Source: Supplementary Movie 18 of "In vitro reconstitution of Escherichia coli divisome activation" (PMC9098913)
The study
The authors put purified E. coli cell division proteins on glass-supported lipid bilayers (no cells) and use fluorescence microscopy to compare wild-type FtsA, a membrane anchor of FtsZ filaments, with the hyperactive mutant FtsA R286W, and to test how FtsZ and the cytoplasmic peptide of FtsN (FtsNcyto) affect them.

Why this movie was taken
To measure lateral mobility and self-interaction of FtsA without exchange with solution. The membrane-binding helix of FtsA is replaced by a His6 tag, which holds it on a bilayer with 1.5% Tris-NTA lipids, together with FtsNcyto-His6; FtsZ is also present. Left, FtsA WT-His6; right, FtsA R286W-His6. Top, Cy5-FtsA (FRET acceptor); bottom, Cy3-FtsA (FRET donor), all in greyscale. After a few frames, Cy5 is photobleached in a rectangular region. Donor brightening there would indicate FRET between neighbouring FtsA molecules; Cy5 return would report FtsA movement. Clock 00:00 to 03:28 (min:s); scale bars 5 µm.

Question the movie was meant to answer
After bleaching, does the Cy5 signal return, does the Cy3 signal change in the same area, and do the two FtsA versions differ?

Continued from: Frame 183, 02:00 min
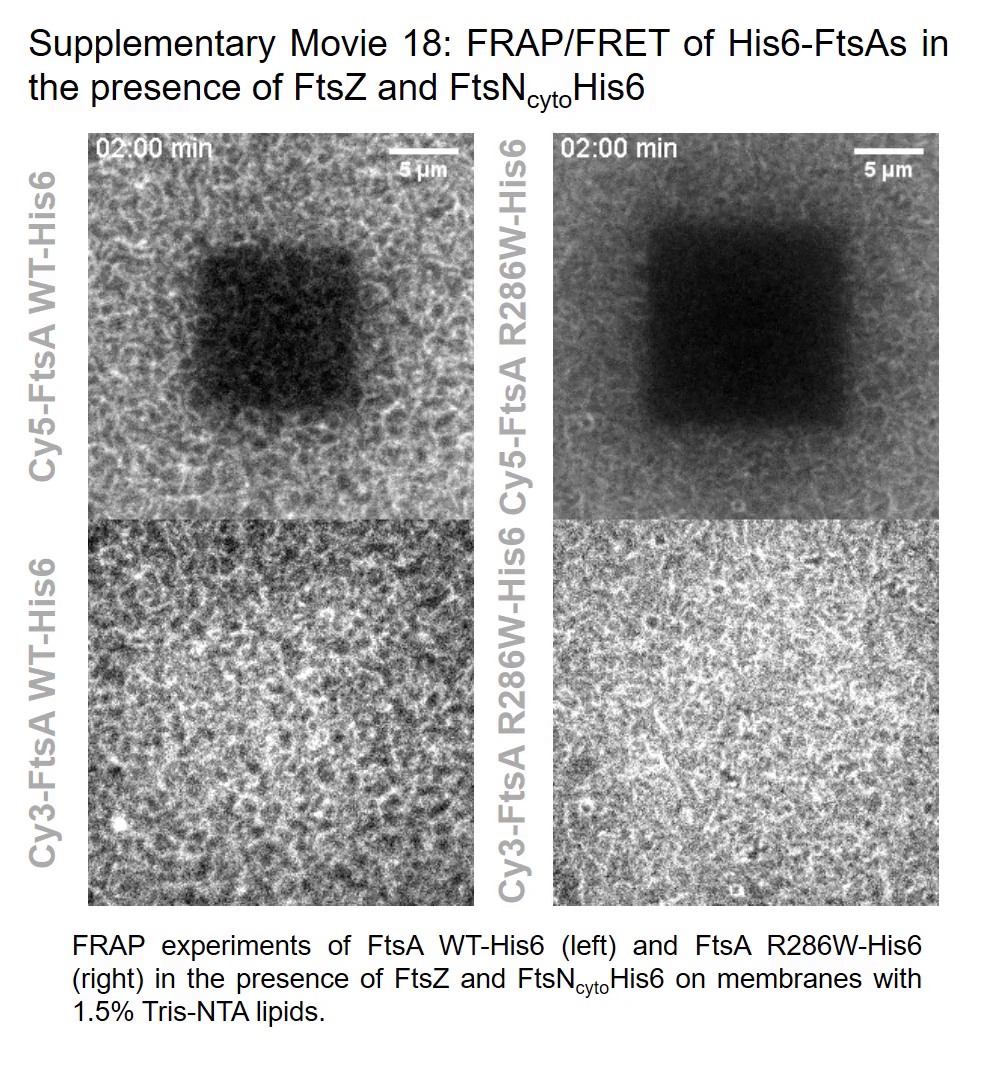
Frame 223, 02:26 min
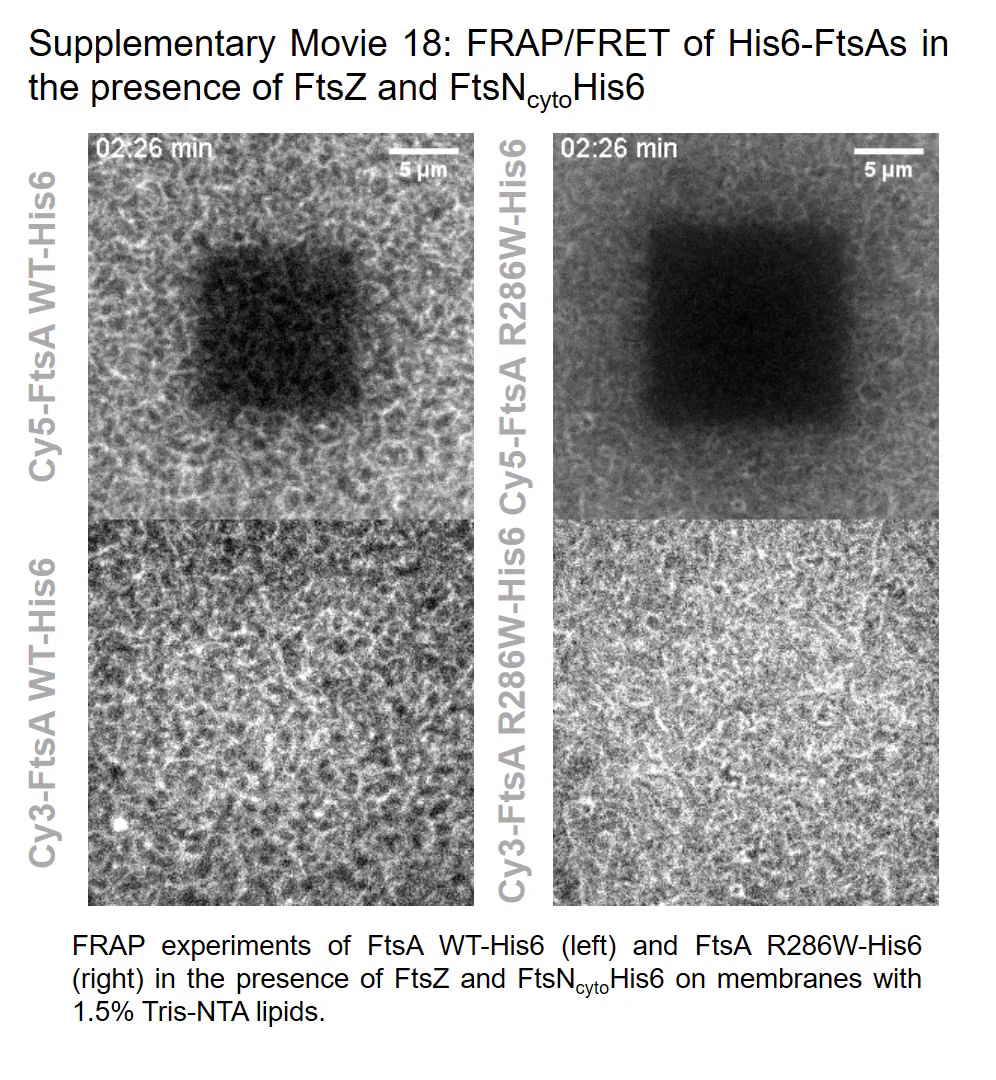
FtsA of both versions is still confined about 2 min 16 s after bleaching. The borders of the Cy5-depleted areas have not advanced visibly, while the slow return inside continues: WT's mesh reaches about 16% of its prebleach level and R286W about 13%. The long wait without refilling strengthens the case that most FtsA is held in slowly mixing assemblies, but does not reveal whether FtsZ, FtsA self-association or lipid attachment is the main restraint.

Cy3-FtsA fades further, with the bleached area no longer standing out from the normal brightness profile of the field. Donor bleaching remains the simplest explanation, since most acceptors there have not come back.

The filaments keep their arrangement. The same WT gaps are still open, and R286W's longer strands, including the one along the side of the field outside the bleached area, lie on unchanged paths and are clearer in Cy3 now that the display no longer saturates. R286W bound along them is probably following stable FtsZ–FtsA filaments or small bundles. The small ring at the edge of the field persists.

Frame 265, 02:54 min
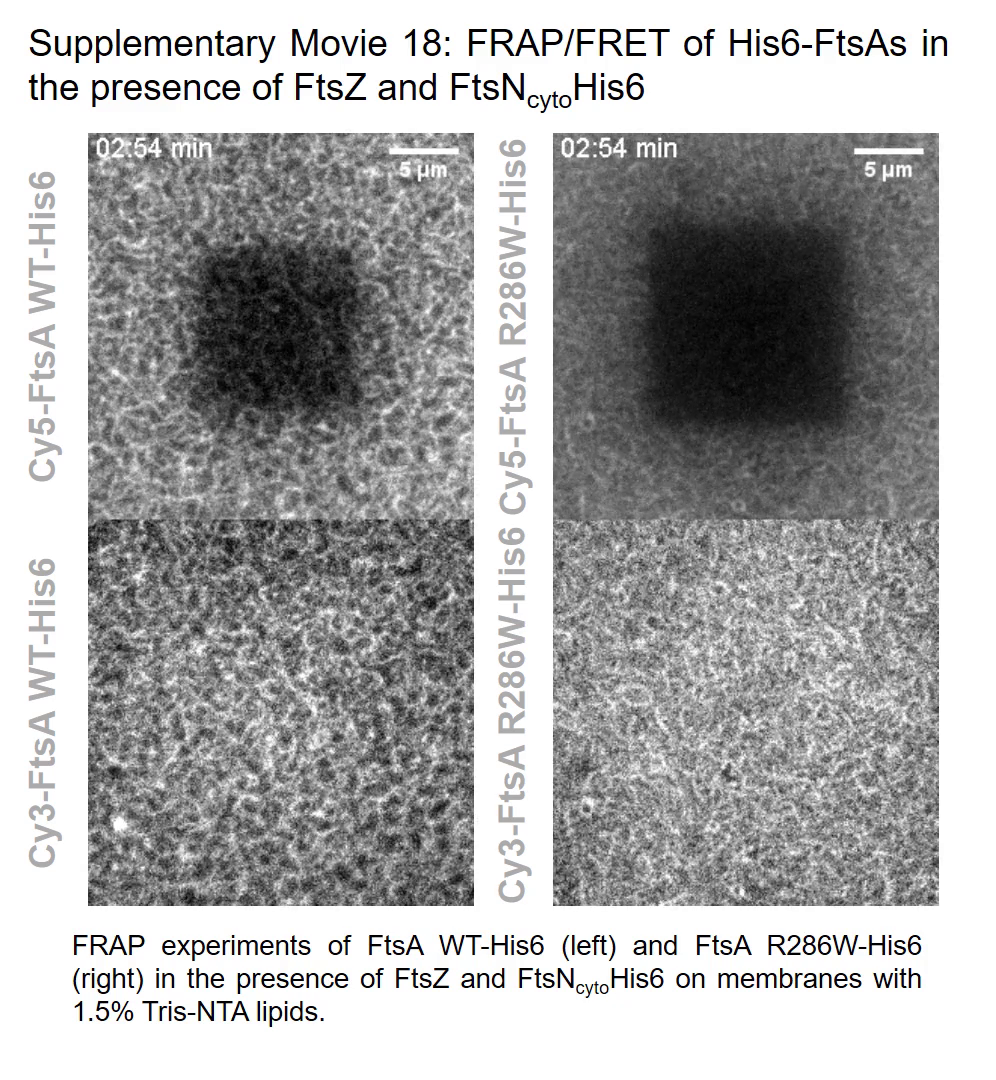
FtsA of both versions still hardly mixes across the bleach borders, now about 2 min 45 s after bleaching. The Cy5-depleted areas keep their size. Within them WT's mesh brightens steadily, to about 17–18% of its prebleach level, and remains on its original strands, while R286W reaches about 13% and only a trace of its old pattern can be made out. A return at a nearly constant rate over the whole area fits slow supply from solution better than a small fast-diffusing pool, which would have spread and levelled off early.

Cy3-FtsA becomes dimmer and grainier, most clearly for R286W. With little acceptor back, donor bleaching is again more likely than renewed FRET.

R286W's longer strands persist. The strand along the side of the field keeps the same path; its breaks in single images reflect the falling Cy3 signal rather than filaments separating. The ring at the field edge likewise becomes harder to see in Cy3 but stays visible in Cy5, so it has not disassembled. WT gaps keep their places with only small changes of outline.

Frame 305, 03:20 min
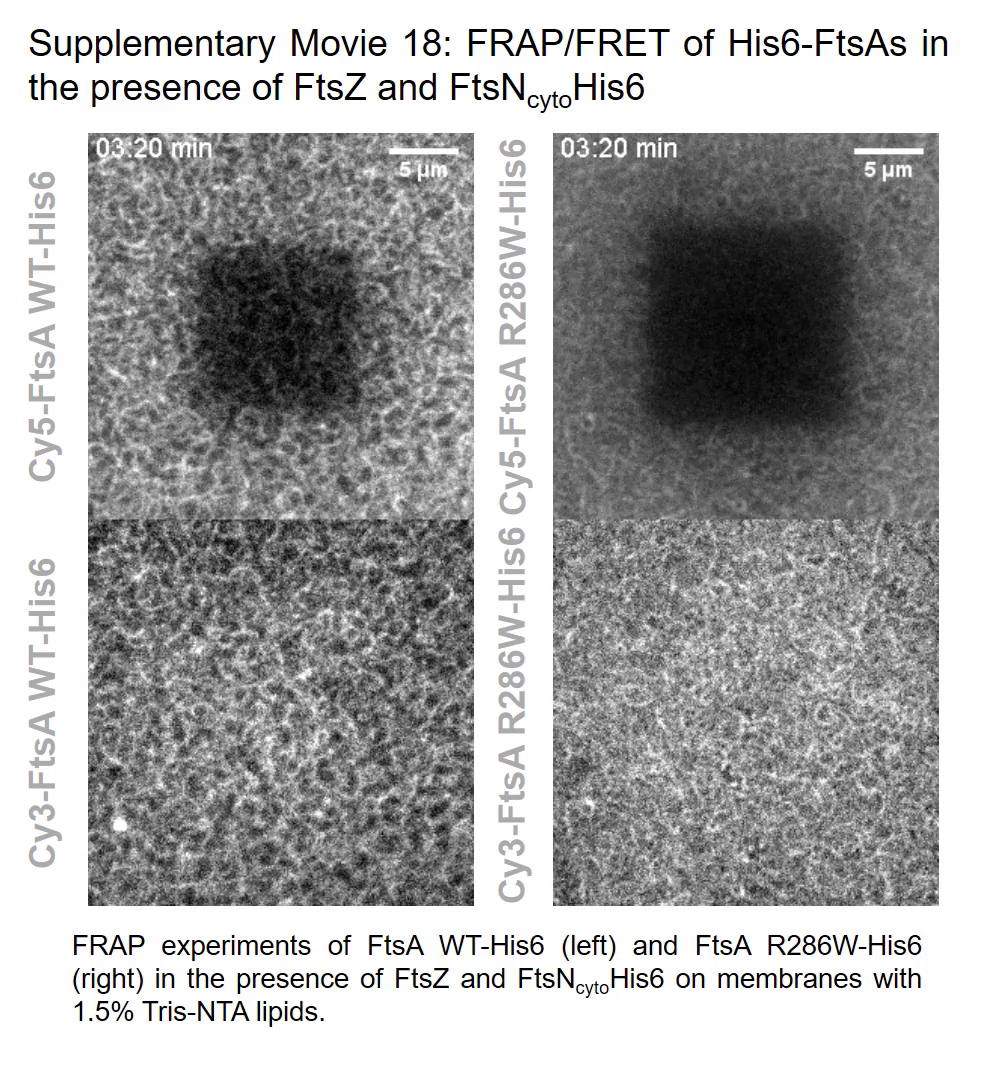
FtsA of both versions remains confined more than three minutes after bleaching. The Cy5-depleted borders have broadened by only a few tenths of a micrometre since the bleach, which puts the effective diffusion of most FtsA near a thousandth of a µm²/s, over a thousandfold slower than a free lipid-anchored protein. R286W's border spreads slightly more than WT's on average (roughly 0.0015 against 0.0006 µm²/s), but the uncertainties overlap.

WT's internal mesh is still gaining, to about 19% of its prebleach level, and R286W's area to about 14%. The gain reaches the centre, which lateral movement at these rates could not supply, so slow exchange with solution or reactivated dye must add to it. Different bleach sizes and a changing display scale still prevent a firm ranking.

Cy3-FtsA fades only slightly more, and its bleached area keeps no excess. That is not proof that FRET has resumed, since most acceptors are still missing. WT gaps and R286W's strands keep the layout they had before bleaching, with small local changes. FtsA therefore belongs to a network that is itself nearly fixed, and slow mixing follows naturally. The small R286W rings stay in place.

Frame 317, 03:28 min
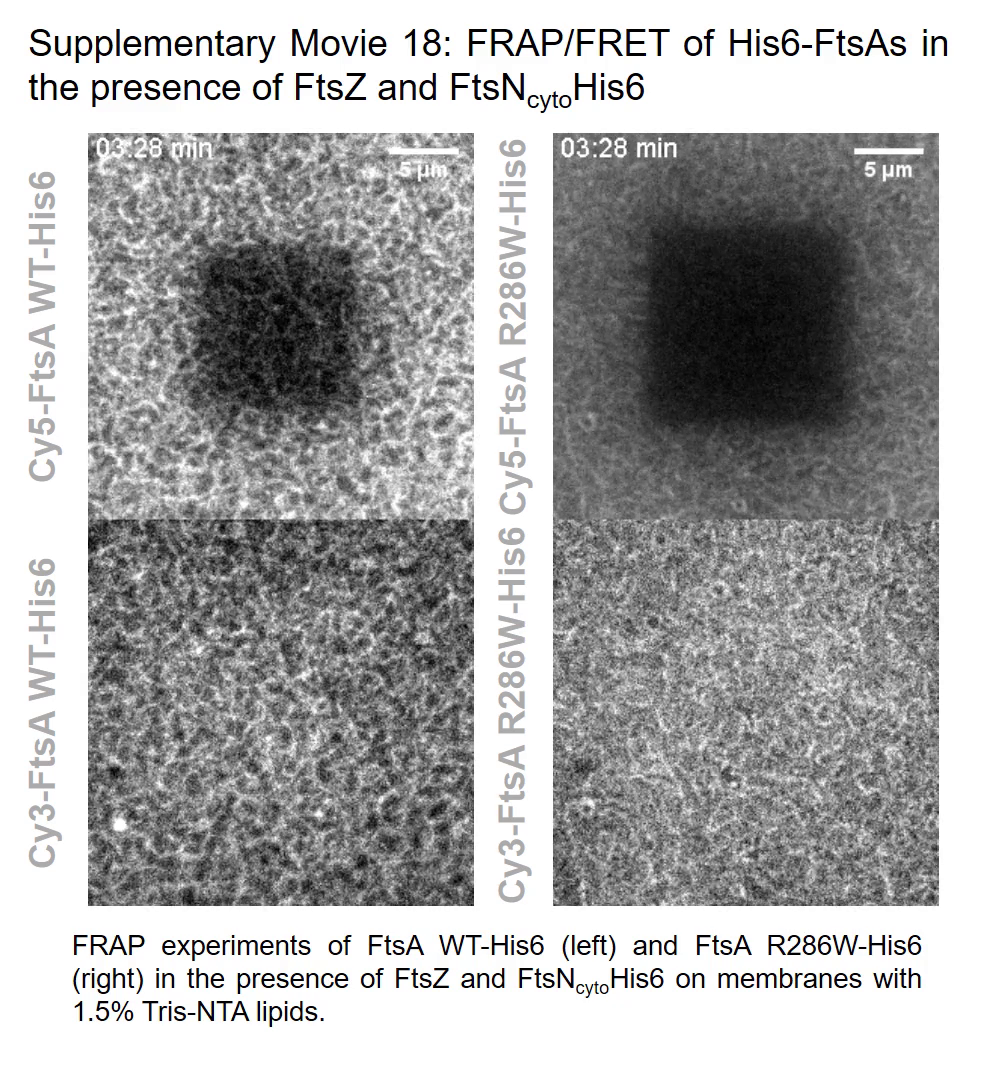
FtsA of both versions stays confined to the end: over these last eight seconds the Cy5-depleted areas keep their borders and neither refills. WT's Cy5 mesh looks brighter and crisper at the final time point, but the whole field steps up by about a sixth at once, inside and outside the bleached area, so this is a change of display or intensity and not FtsA arriving. WT gaps and R286W's strands keep their places.

The movie gives a clear answer on two points. Both versions show the donor rise expected for FRET, so FtsA molecules lie within nanometres of one another, and both mix very slowly along the membrane, as expected for FtsA held in a nearly static network. Each regains a little Cy5 slowly, WT somewhat more (about 19% against 14%), without large lateral movement. In electron microscopy, FtsN's cytoplasmic peptide makes full-length FtsA form antiparallel double filaments, more readily for R286W (PMC7613929); similar self-assembly is a possible restraint here. The versions differ clearly in texture, while a difference in FRET cannot be read from these images. Without a field lacking FtsNcyto or FtsZ, the movie cannot show which of them promotes this self-interaction or restraint.

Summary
FtsA links FtsZ filaments to the membrane; here a His6 tag holds it on the bilayer, so FtsA can be followed as it moves sideways and meets its neighbours. Before bleaching (00:00–00:08), WT forms a dense mesh around FtsA-poor gaps, while R286W forms finer curved strands over a substantial background. Both layouts are nearly static: the same strands, gaps and rings are recognisable from 00:00 to 03:28, with only slow, small changes. Cy3 climbs by about a fifth across both fields before bleaching, with Cy5 level, so that part is not FRET.

By 00:10, Cy5 has been bleached and Cy3-FtsA jumps to about twice (WT) or 1.8 times (R286W) its level over the same membrane, as expected when donors lose acceptors a few nanometres away. To 03:28 the Cy5-depleted areas stay dark with nearly unmoved borders, so most FtsA hardly mixes over micrometres (effective diffusion near 0.001 µm²/s). Cy5 inside rises slowly, from about 7% to 19% of its prebleach level in WT, on the old strands, and to 14% in R286W. Cy3's local excess is lost within about two minutes, probably because unquenched donors bleach faster.

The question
The movie gives a partial answer. Cy5 return is small in both versions but not zero, and it continues to the end; WT regains somewhat more (about 19% against 14%). Because the centre gains too while the borders hardly spread, lateral movement alone cannot supply it. Cy3 clearly rises in and around the bleached area in both versions (00:08 versus 00:10), which supports FRET between neighbouring FtsA molecules. Crowding or bridging by FtsZ or FtsNcyto could contribute, and a Cy5-only control would exclude conversion of Cy5 into a Cy3-like dye. The later loss of the Cy3 excess does not show FRET resuming, since most acceptors are still missing. R286W's rise looks broader, but different bleach sizes, display saturation, changing display scale and unknown labelling ratios prevent ranking FRET.

In the paper's Movie 16, with FtsZ but no FtsNcyto, R286W-His6 on 1.0% Tris-NTA regains over half of its Cy5 in about three minutes and WT only about a tenth. R286W's restraint here could therefore come from FtsNcyto, but on 2.0% Tris-NTA R286W is also slow without it (about 16%), so the higher lipid tag density here (1.5%) may contribute.

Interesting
First, the networks hold their layout for minutes, whereas FtsZ patterns with R286W-His6 and no FtsNcyto on 1.0% Tris-NTA largely rearrange within about 100 s (Movie 15). In Movie 17, made with FtsNcyto on 1.5% Tris-NTA, labelled FtsZ also mostly keeps its paths. FtsNcyto with dense FtsA may lock the filaments; FtsN's peptide is known to make FtsA form double filaments (PMC7613929). I am confident of the stillness, less so of the cause. Bleaching labelled FtsZ, with and without FtsNcyto and GTP turnover, would show whether subunits still exchange along fixed paths.

Second, Cy5 returns to WT's original strands over the whole bleached area at a steady few percent per minute, more slowly for R286W. This could be FtsA exchanging with solution onto a fixed scaffold, or Cy5 recovering from a dark state. Confidence in the rise is good, in its cause low. Washing out soluble protein, an unlabelled FtsA chase and fixed-protein controls would separate these.

Third, small R286W rings keep their places for minutes. They could be curved FtsZ–FtsA filaments renewed in place, or protein gathered at membrane defects. Persistence is clear; the mechanism is a guess. Imaging labelled FtsZ and lipid together, then blocking GTP hydrolysis, would show whether rings treadmill or mark defects.

